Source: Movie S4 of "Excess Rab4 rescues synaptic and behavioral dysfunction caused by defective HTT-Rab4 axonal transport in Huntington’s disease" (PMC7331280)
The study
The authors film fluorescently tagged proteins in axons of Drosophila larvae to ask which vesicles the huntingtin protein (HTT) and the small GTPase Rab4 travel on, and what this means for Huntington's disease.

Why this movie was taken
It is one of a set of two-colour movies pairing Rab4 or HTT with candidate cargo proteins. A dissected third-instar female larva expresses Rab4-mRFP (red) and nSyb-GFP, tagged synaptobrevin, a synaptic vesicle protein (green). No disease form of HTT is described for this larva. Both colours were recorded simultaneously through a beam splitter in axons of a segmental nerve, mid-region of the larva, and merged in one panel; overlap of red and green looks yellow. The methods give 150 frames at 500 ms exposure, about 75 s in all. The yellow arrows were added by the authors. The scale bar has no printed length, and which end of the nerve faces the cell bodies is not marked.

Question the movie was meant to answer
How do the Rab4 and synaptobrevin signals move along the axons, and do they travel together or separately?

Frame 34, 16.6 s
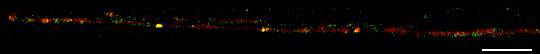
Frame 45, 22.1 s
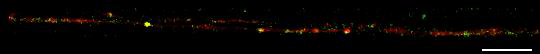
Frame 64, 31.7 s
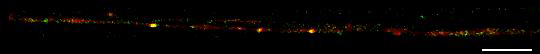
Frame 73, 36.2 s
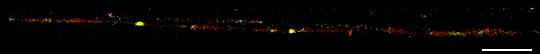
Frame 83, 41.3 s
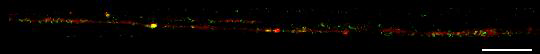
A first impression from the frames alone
A stalled carrier restarts shortly after a Rab4-rich membrane reaches it, three times. Seen: the second carrier hardly moves for about 16 s, then starts when returning travellers reach its neighbourhood and a Rab4-rich spot appears just past it. It pauses at 23.7-25.2 s as the turned-back Rab4-rich spot reaches it, then makes its fastest run of that period. The front part sits from about 47 to 62 s and leaves by 63.9 s, after another Rab4-rich arrival merges with the trailing part and Rab4 signal bridges to the front part at 61.4 s. Established: Rab GTPases can recruit motor-linked effectors. Inference: contact could donate active Rab4, motors or adaptors, or dislodge a tether. The notes treat each encounter alone. Three cases can be chance, and the 42 s encounter gave only creeping at first.

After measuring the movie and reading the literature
Vesicle restarts near passing vesicles, cause unproven
In one fly nerve, a stalled vesicle starts moving just as another passes, but earlier passers did not start it, a later meeting stopped it first, and it also restarted alone, so contact is not shown to trigger movement.

Vesicles in axons stop and start often, so a restart near another vesicle matters only if contact changes the odds. That test needs many kymographs and cannot be run here. What can be checked is whether the three claimed cases are what they seem, and whether failures were left out.

One of three fits. Carrier 2 stalls for about 15 s and leaves at frames 31-32. A faint Rab4 traveller approaches until frame 30, and a Rab4 spot is ahead of the carrier by frame 34. The traveller is invisible at frames 31-33, so contact and departure cannot be ordered.

The second case is misdescribed. The carrier was already running; the opposing spot meets it at frame 48, it stops for about 1.5-2 s, then goes on at its fastest. Contact with the trailing carrier near frame 78 also begins a pause. A brief pause that starts at contact must end soon after contact, so these are not triggered restarts.

The third is a real sequence with uncertain identity. A Rab4 arrival joins the trailing part, red bridges to the front part at frame 123, one spot leaves about 2 s later and another follows. Which membrane left first is not determined.

Failures were omitted. The third author-marked carrier reaches carrier 2 and a spot appears beyond it at frames 13-16, yet carrier 2 stays for about 8 s more. Another Rab4 spot passes slightly above at frames 7-8 without effect. So 2 of 4 encounters with an existing pause were followed by departure. Carrier 2 also restarts after frame 64 with no visitor visible at high gain.

Some numbers favour the claim. Under the better pause rule, pause-ends cluster after encounters (P 0.015-0.15); under a stricter rule that misses two pauses they do not (P 0.36-0.75). The test was built after looking, and two hits are circular. Carrier 2 red rose 16% after frame 32 but not after 48.

No clear contact-triggered restart was seen in 0 of 5 other movies. Of eight measured crossings of static spots, seven gave under 2 px of movement and one 2.6 px that reversed. One was Rab4 reaching Rab4, which brightened and stayed. These spots may be anchored, so the control is weak.

Fig. 2b plots these tracks; no comment on encounters was found. Stops at other cargo and spontaneous resumption are known. Ordinary stop-and-go is the best reading; contact-driven restart is not excluded, and its mechanism is untested.

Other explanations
(1) Contact frees a tether or nudges a stalled carrier, about 10%. For: departure within about 1 frame of the pass at 32, in the passer's direction. Against: no departure at 13-16; order at 32 unresolved.
(2) Contact donates active Rab4, motors or adaptors, about 4%. For: red joins the front at 123 before a spot leaves, and carrier 2 red rises 16% after 32. Against: no gain at 48, and Rab4 gain without movement in S10. Saturated pixels limit all of these.
(3) A shared local cause, such as a microtubule end or an obstruction clearing, about 10%. For: several cargos slow at x about 295-305 and 250-280. Against: nothing structural is labelled.
(4) Compression or identity error makes the encounters, about 4%. For: faint red is lost in dark gaps and lanes lie 4-5 px apart. Against: tracks last many frames and match the published kymograph.

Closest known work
PMC6823667 (opened, passages), nearest: review of axonal crowding, citing Sood 2018 and Che 2016 (neither opened): stationary cargo impedes moving cargo and builds local stalls. Same: stops at contact. Differs: the finding claims contact starts movement.
PMC7873188 (opened, passages): synaptic vesicle precursors in C. elegans pause at microtubule ends and resume, fitted by a single rate constant. Same: resumption without a partner. Differs: mostly shorter pauses, no collisions.
PMC13070254 (opened, passages): Rab4 vesicle transport and Klp98A in Drosophila larvae; no encounter-restart result in the passages read. Its reference list includes Skjeldal 2012, fusion of early endosomes inducing motor-driven tubules; a lead, not opened.
PMC10662051 (abstract only): purified dynein and kinesin-3 reproduce runs, pauses and reversals without regulators.
Left as new if true: restart caused by arrival of Rab4-rich membrane; not found in seven searches or an eighth, and not supported here.

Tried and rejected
Velocity rule for pauses: missed visible pauses at 48-51 and 61-64; replaced by a plateau rule that finds both. Repeated frames: none. Drift: may explain much of the early creep, not the departures. Rab4 gain as a sign of donation: +16% at frame 32, none at 48, saturated. Circular-shift test: changes with rule, window and encounters. Hidden visitor at the frame-64 restart: none seen at high gain. Static-spot controls in three movies: no start, but weak.

